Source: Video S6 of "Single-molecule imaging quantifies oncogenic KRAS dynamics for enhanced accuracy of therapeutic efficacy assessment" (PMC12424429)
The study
The authors track single molecules of the signalling protein KRAS, normal and cancer-mutant, and of its partners SOS1 (upstream) and BRAF (downstream) at the plasma membrane of living SW48 human colorectal cancer cells, and measure how they move before and after EGF stimulation and with drugs.

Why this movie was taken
It is one of two two-colour recordings that follow KRAS together with a partner; here the partner is BRAF. Wild-type KRAS is tagged with tdStayGold (green) and BRAF carries a HaloTag7 labelled with TMR dye (magenta); overlap looks whitish. The cell was serum-starved for 1 h, then given EGF (10 nM). Both colours were recorded at once by TIRF microscopy, which shows only the membrane facing the coverslip, at 33 ms per frame. After a title card there is one small enlarged merged panel, about 2 µm wide; scale bar 1 µm. Playback is slowed 5 times (6 frames per second). No clock is printed. Any circles, arrows or track lines are added by the authors.

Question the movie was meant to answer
How do single KRAS and BRAF molecules move at the membrane after EGF, and how do their positions relate to each other over time?

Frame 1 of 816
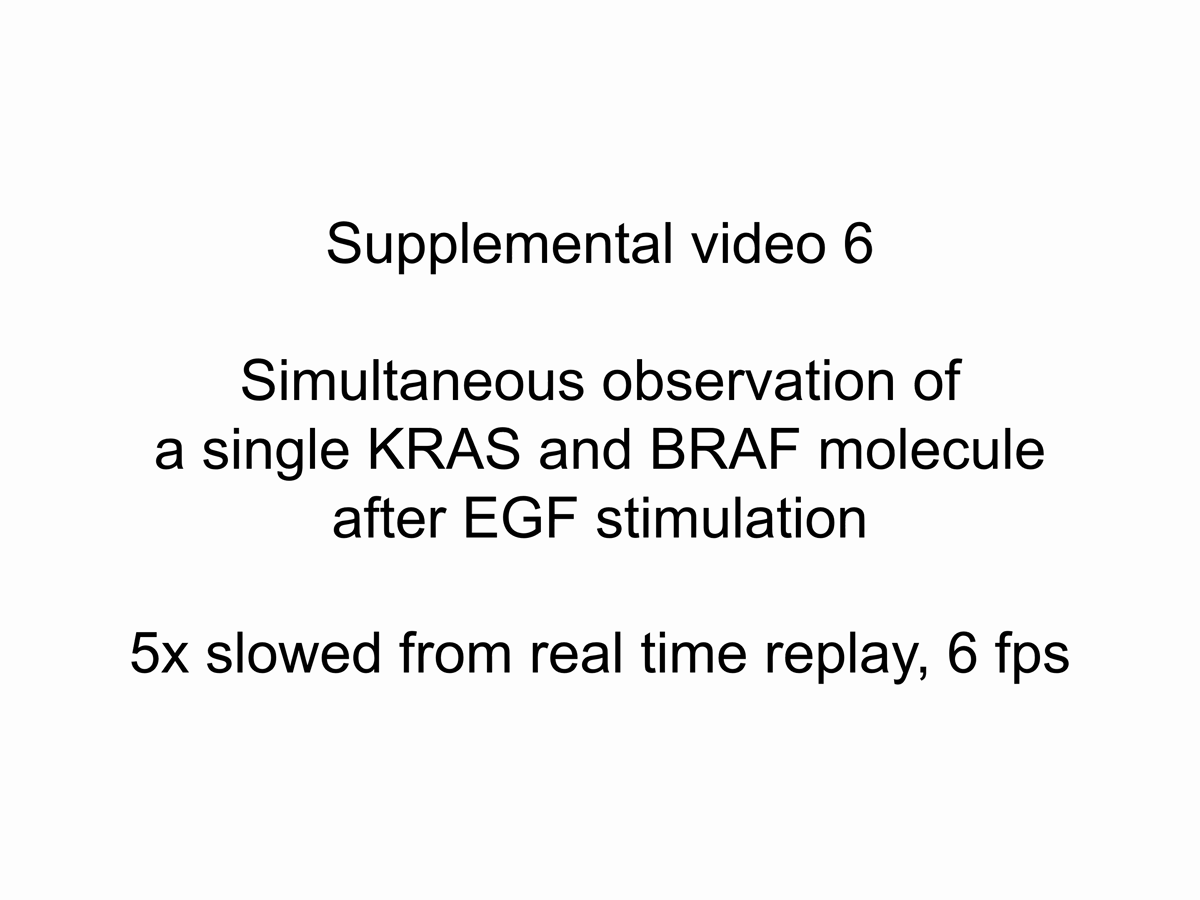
KRAS is a small GTPase held on the inner face of the plasma membrane by a farnesyl lipid and a positively charged tail, so it can diffuse sideways while switching between GDP-bound (off) and GTP-bound (on) states. When EGF activates its receptor, the adaptor GRB2 brings SOS1 to the membrane, where SOS1 helps KRAS exchange GDP for GTP. BRAF normally waits in the cytosol, folded shut and clamped by 14-3-3. KRAS-GTP captures its RAS-binding domain, the neighbouring cysteine-rich domain touches membrane lipid, and BRAF can then open, dimerise and signal through MEK to ERK. All of this is known from other work.

The experiment asks whether one KRAS and one BRAF meet, travel together and part. Because TIRF reports only molecules at the basal membrane, a sharp BRAF spot should mean BRAF held there, whereas cytosolic BRAF diffuses too fast to form one. Overlap alone shows proximity within about 200 nm; sustained shared movement would be stronger evidence of a complex.

The title card shows no membrane yet, and announces a single KRAS and a single BRAF followed after EGF. After starvation, most wild-type KRAS was probably GDP-bound, and EGF should now be raising the GTP-bound fraction.

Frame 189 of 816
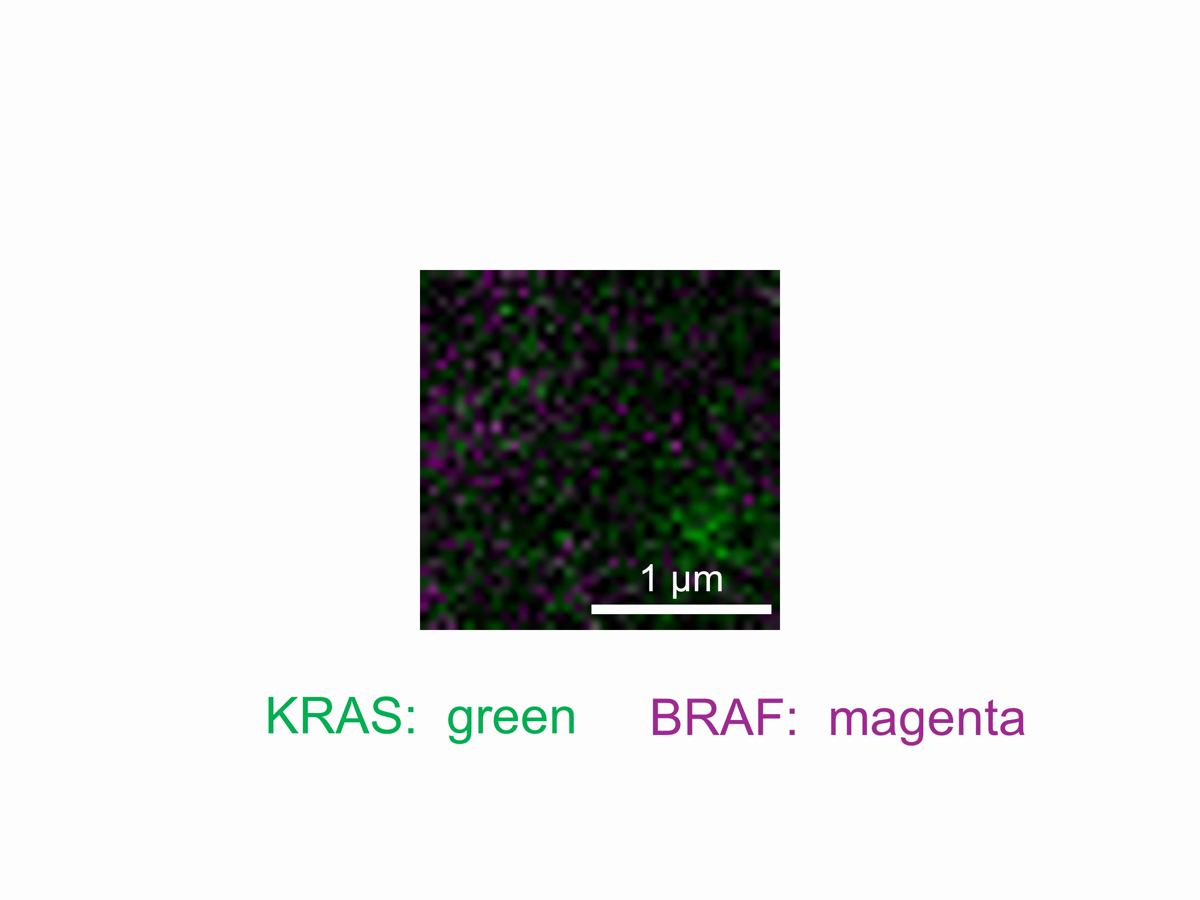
A KRAS molecule is on the basal membrane with no detectable BRAF partner. KRAS forms one faint patch, roughly 0.3-0.4 µm across, while the BRAF signal is only scattered speckle, with no compact spot on or beside KRAS. The speckle is slightly denser on the side of the membrane patch away from KRAS, but it is too close to noise to count as bound BRAF; some may come from cytosolic BRAF passing through the TIRF layer.

KRAS looks broader than a stationary single molecule should. A freely diffusing lipid-anchored protein, at about 0.5 µm²/s in other cells, would move about 0.25 µm during one 33 ms exposure, so lateral diffusion is probably smearing it, though low photon counts could contribute.

KRAS may be GDP-bound, or GTP-bound but not yet joined by BRAF. It could also hold an unlabelled effector, so a missing BRAF spot does not prove that KRAS is inactive. One frame cannot show its path.

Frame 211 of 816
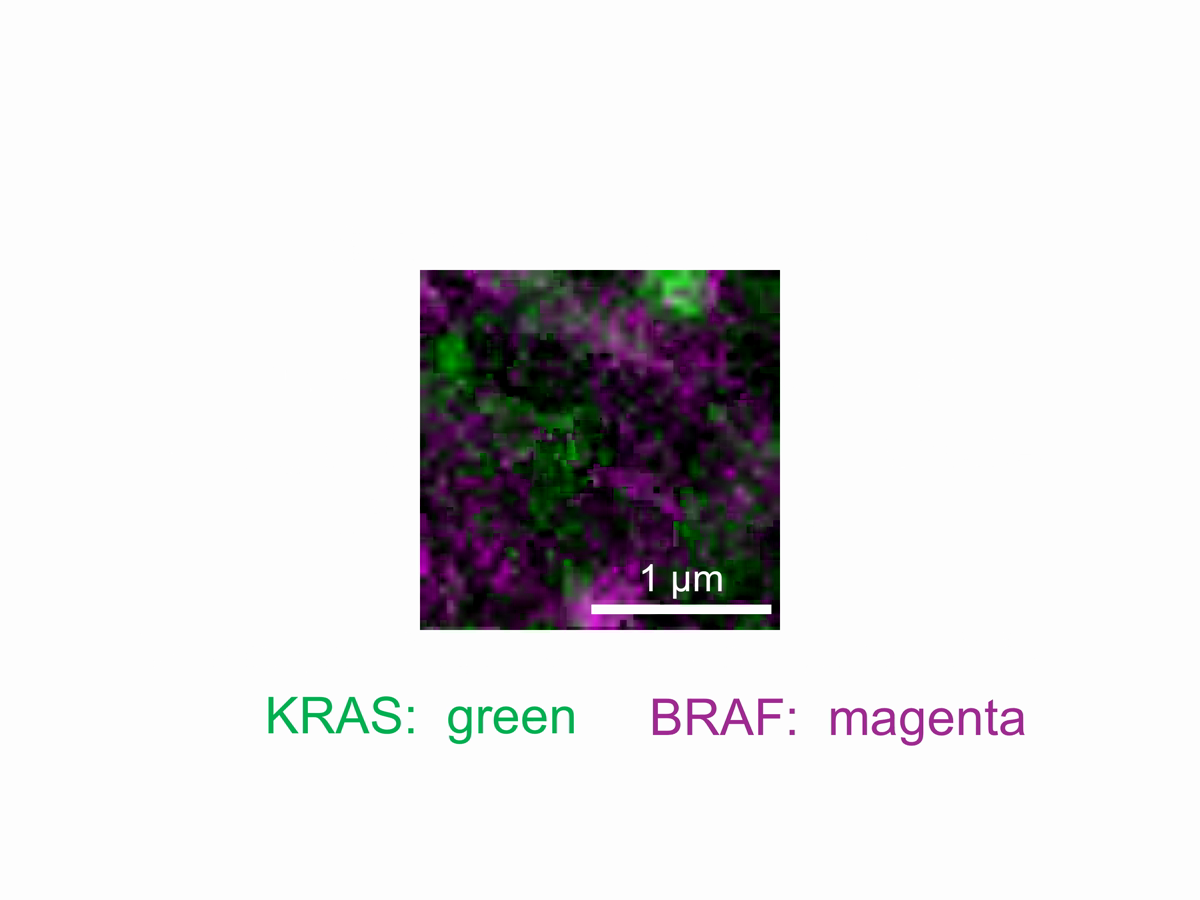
BRAF may now be reaching the membrane, but away from the clearest KRAS molecules. A compact BRAF patch, about 0.3 µm wide, appears at the edge of this membrane area, more than 1.5 µm from either bright KRAS spot. If it persists, membrane binding is the likely cause; endogenous, untagged RAS could be holding it, and its pale flank leaves room for a dim tagged KRAS. The general rise in BRAF speckle is less telling, because compression merges noise into patches.

KRAS molecules are turning over and moving. The faint one is gone after a single 33 ms exposure, and a brighter one is present about 1 µm away; that is about four times the typical free step at 0.5 µm²/s (0.26 µm), so it is almost certainly a different KRAS. In the next exposure a bright KRAS lies about 0.4 µm farther on, a long but possible diffusive step for the same molecule. Another KRAS has appeared on the opposite side. The brighter KRAS looks slightly pale, but without a distinct BRAF spot there, this is not evidence of a complex.

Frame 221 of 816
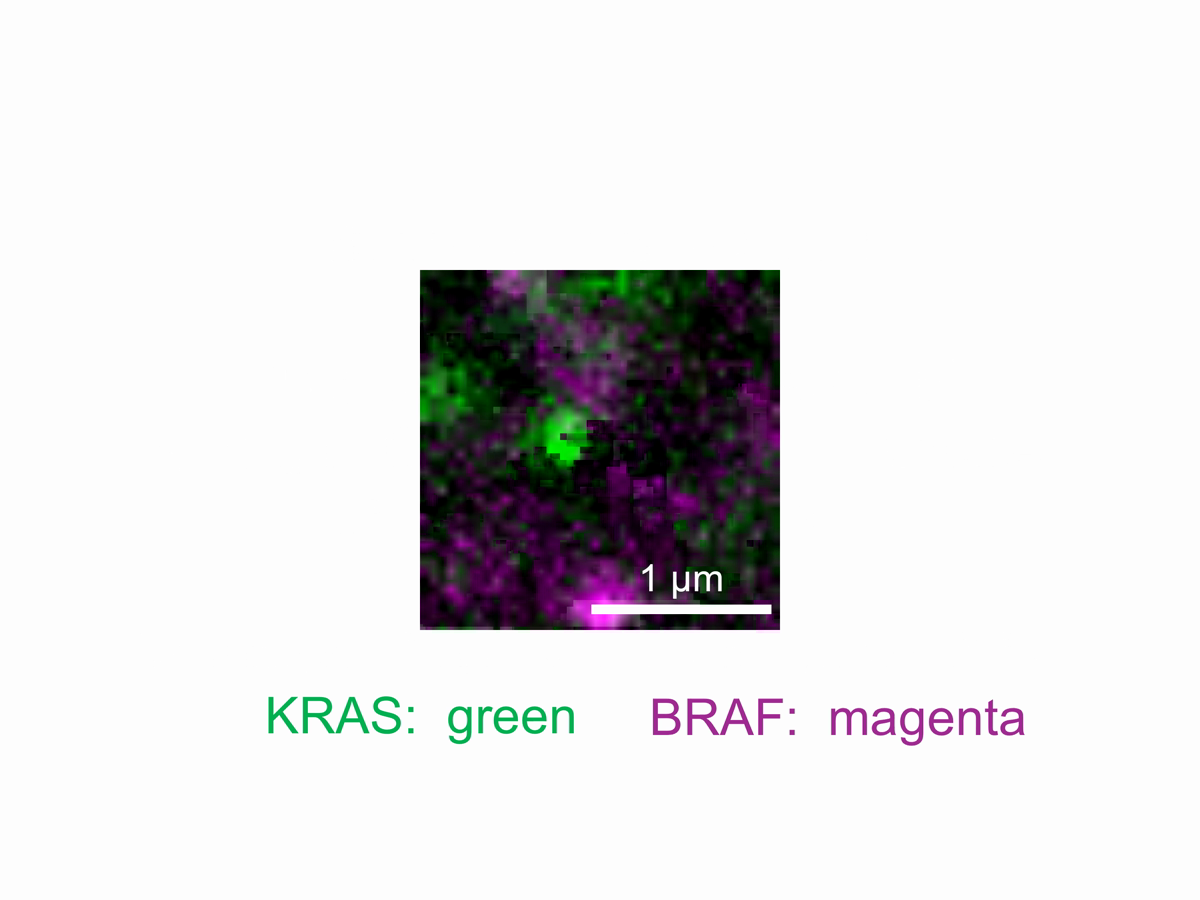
BRAF is now more convincingly at the membrane. Its compact patch has stayed within about 0.1 µm of its earlier position and become brighter from one 33 ms exposure to the next. Cytosolic BRAF would not remain there. A freely diffusing membrane protein at 0.5 µm²/s would typically move about 0.26 µm in that time, so one small step favours a slow complex or confined region only weakly. In HeLa cells, activated KRAS that cannot bind RAF spends less time in the slow state (PMC7060043), so RAS-bound BRAF would be expected to move slowly. No distinct KRAS sits on this BRAF, so its anchor could be untagged RAS or a dark KRAS.

The sharpest KRAS lies about 1 µm from BRAF, where there was only a diffuse KRAS signal before. Its compactness suggests little movement during the exposure, perhaps a pause by a molecule already nearby; arrival from elsewhere is also possible. The broader KRAS at one side could be the earlier one shifted about 0.2 µm. KRAS and BRAF still show no shared movement.

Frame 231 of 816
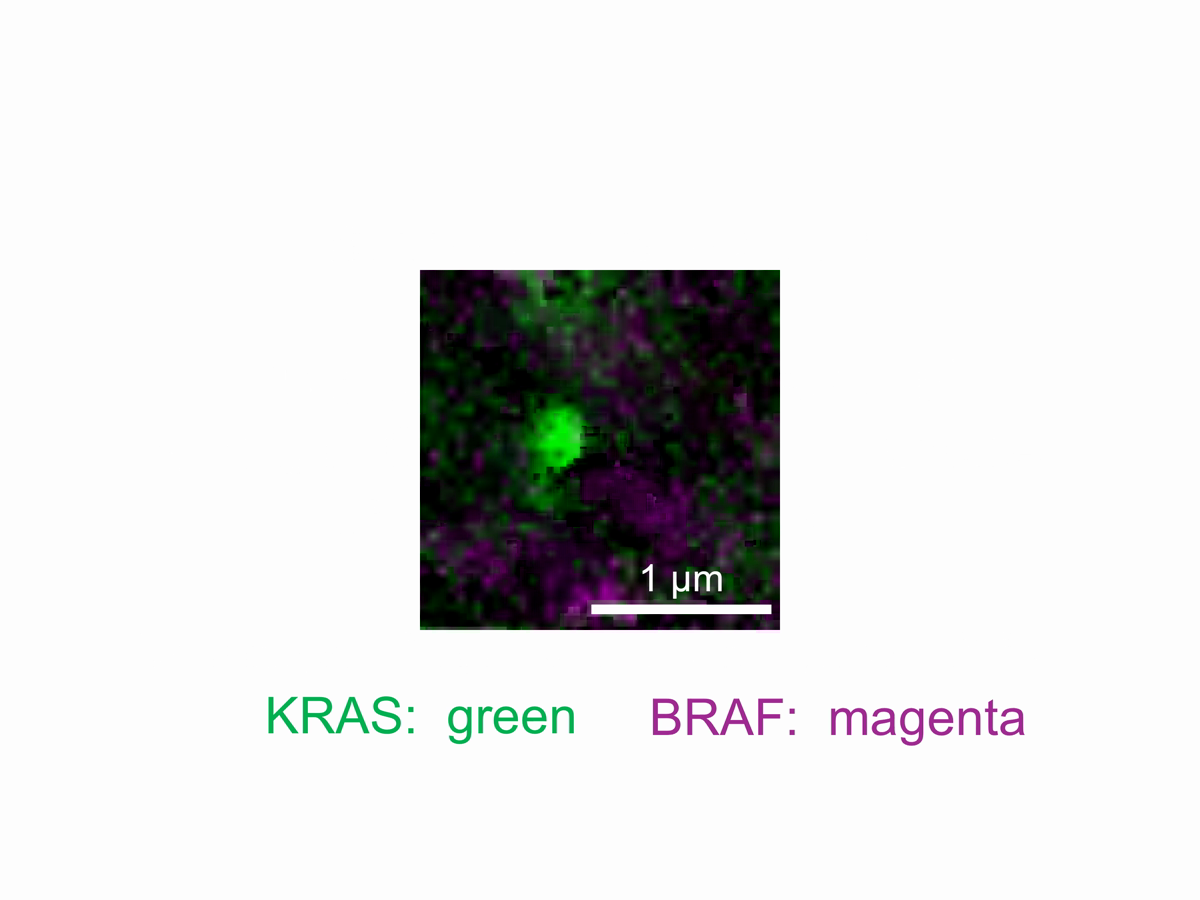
KRAS now appears to be pausing at the membrane. The compact KRAS has moved only about 0.04 µm in one 33 ms exposure, when free diffusion at 0.5 µm²/s would typically carry it about 0.26 µm, which supports the pause suggested earlier, though one step is thin evidence. It is also brighter. A second KRAS may have come within the resolution limit, since the broader neighbour about 0.7 µm away has gone and a weak KRAS tail now extends roughly 0.3 µm to one side; less motion blur is an alternative.

No compact BRAF sits on this KRAS, only a weak, diffuse BRAF signal 0.3-0.6 µm away that compression could have smoothed out of noise. Its anchor may therefore be untagged RAF, another partner or a small membrane domain.

Meanwhile the held BRAF has faded almost in place, after only about two exposures (roughly 70 ms) of clear signal. Release to the cytosol would fit a brief encounter with RAS, but TMR bleaching, blinking or movement out of view could look the same.

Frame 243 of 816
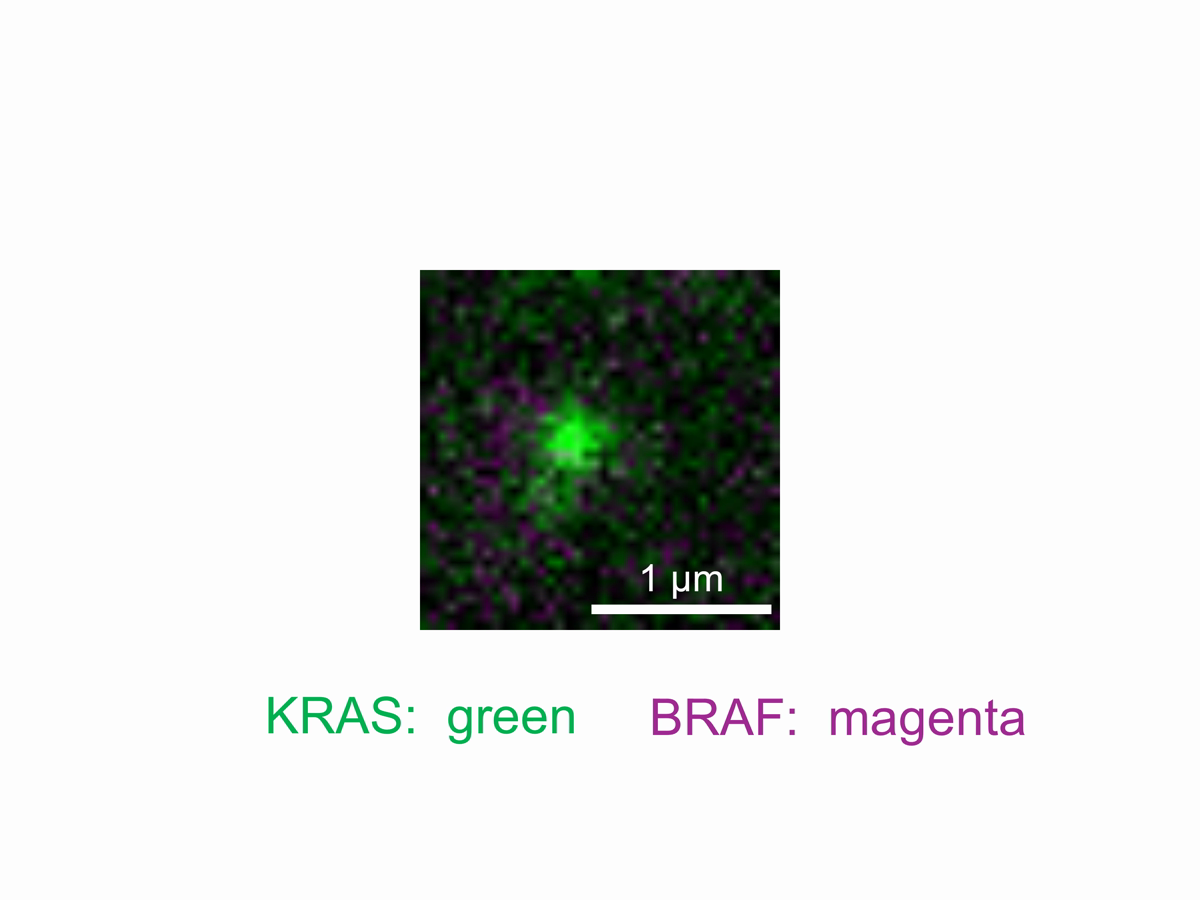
KRAS remains held in a small region of membrane. The bright KRAS has shifted only about 0.05 µm in one more exposure, and has now stayed within 0.1 µm of one site over three consecutive exposures (about 70 ms from first to last), when free diffusion at 0.5 µm²/s would typically carry it about 0.36 µm. The dimmer KRAS signal about 0.3 µm away also persists, so it is probably a second molecule rather than blur of the first. Both could be slowed by the same membrane domain, cortical actin corral or signalling assembly; they are too far apart to be direct partners.

BRAF has not joined them detectably. Its weak speckle beside KRAS is no more compact than noise, and a few pale pixels at the KRAS edge do not establish binding. The earlier diffuse BRAF between KRAS and the held BRAF has vanished, so it was probably smoothed noise. The held BRAF has now disappeared too, with release and TMR bleaching still indistinguishable. So far, KRAS slows without visible BRAF.

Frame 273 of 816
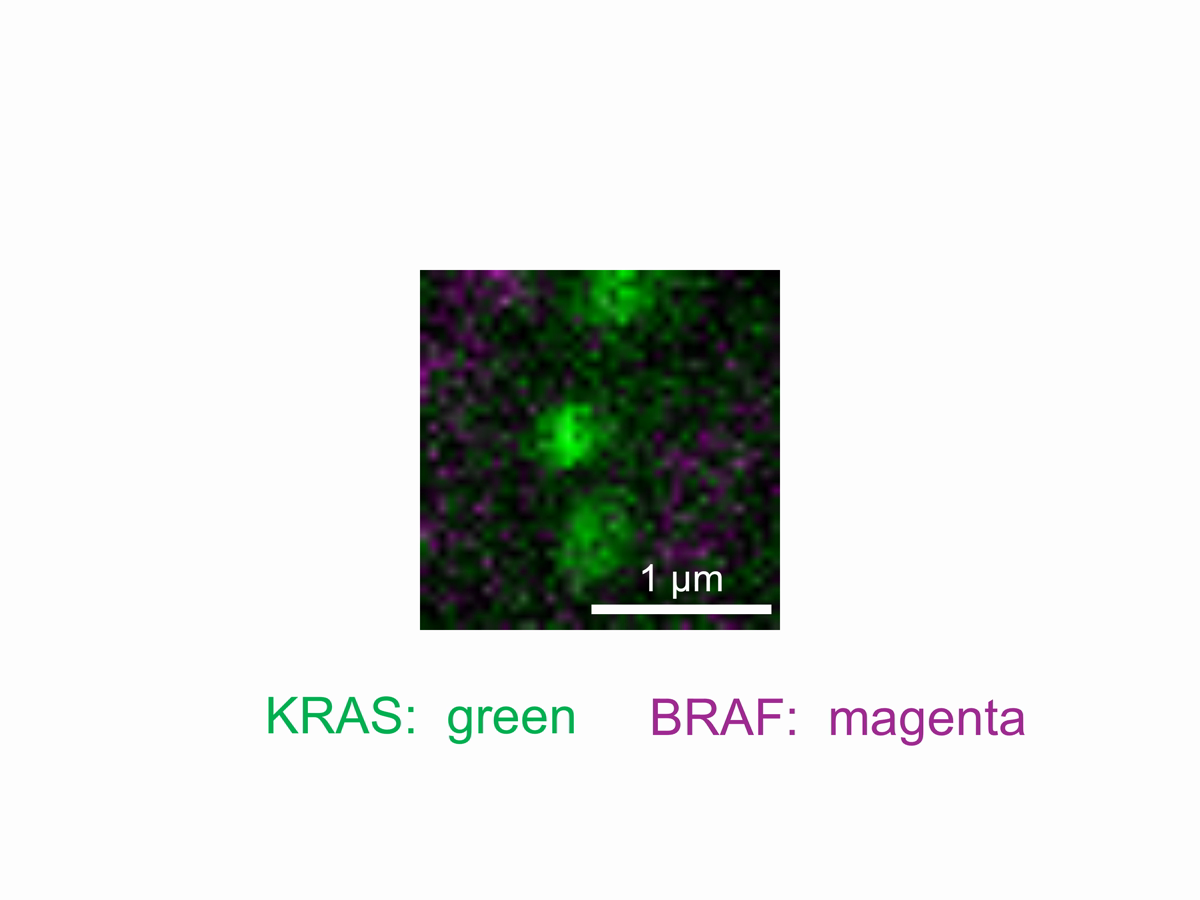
KRAS molecules next to each other are moving differently, so the pause belongs to one molecule or its immediate surroundings rather than to this whole membrane patch. The bright KRAS has stayed within about 0.1 µm over these three exposures (about 100 ms), and has now been near one site for about 170 ms, when free diffusion at 0.5 µm²/s would typically carry it about 0.6 µm. Its dimmer companion has drifted away step by step, from about 0.3 to 0.6 µm. That confirms a second molecule and weakens my earlier idea that one shared domain held both. A third KRAS has entered at the edge and moved roughly 0.3 µm sideways.

The held KRAS is probably tethered to a slow partner or caught in a very small corral. Tagged BRAF is not the visible cause: its signal stays as diffuse speckle, slightly denser about 0.6 µm or more away, with no compact spot on any KRAS.

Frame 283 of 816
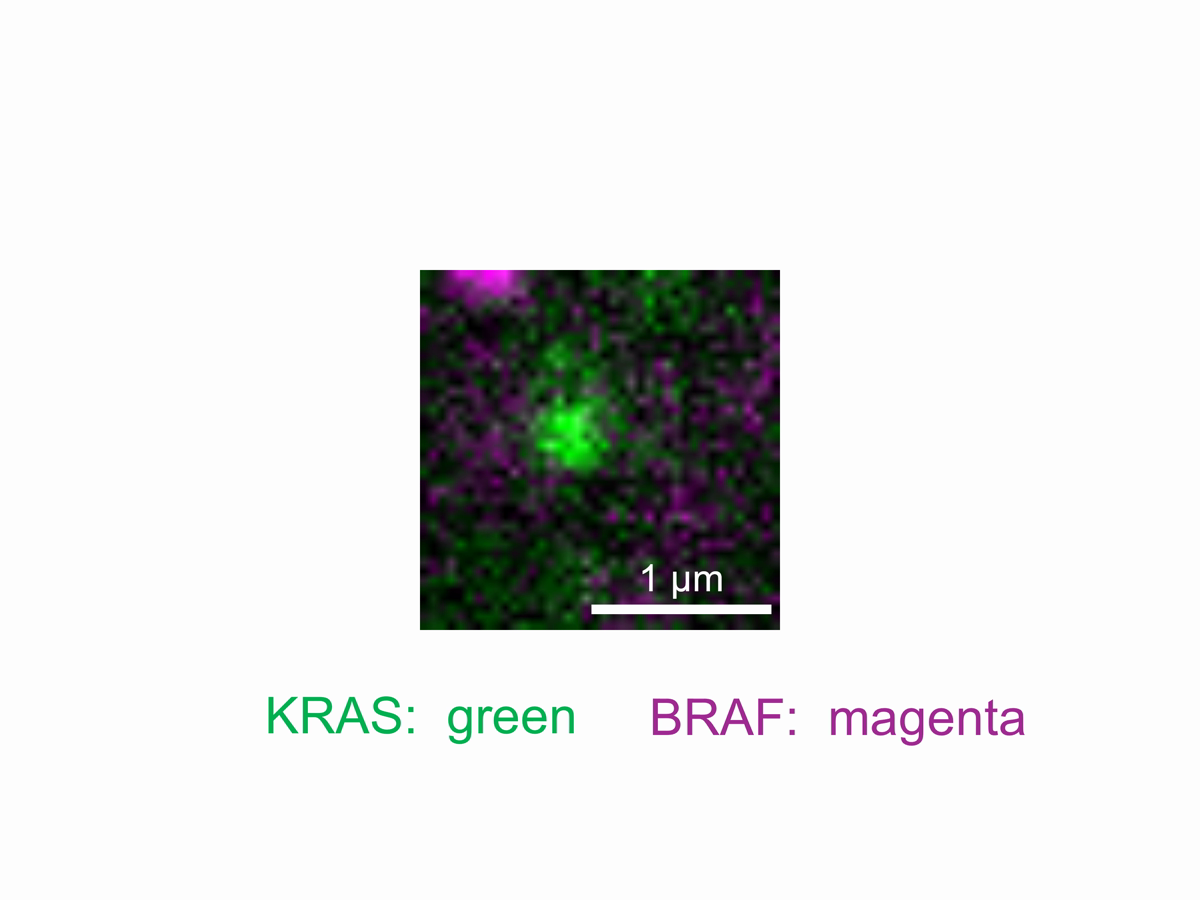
BRAF is at the membrane again, still apart from the paused KRAS. From one 33 ms exposure to the next, the brightest BRAF spot so far has appeared at the edge of this membrane area, about 1 µm from the held KRAS, where there had been only weak speckle. Its compactness argues for a bound molecule rather than passing cytosolic BRAF. It may have landed from the cytosol or slid in from outside the area. No KRAS is visible on it, so untagged RAS is a likely anchor, although part of the spot is cut off.

The held KRAS has moved less than 0.05 µm and has now stayed near one site for about 200 ms, still without BRAF, so its tether outlasts its neighbours' stay. The drifting companion has vanished, by diffusion out of view, blinking or bleaching. A faint KRAS now lies about 0.4 µm from the held one. If it were the third KRAS it would have moved over 0.5 µm in one exposure, about twice the typical free step, so a newly arrived molecule is at least as likely.

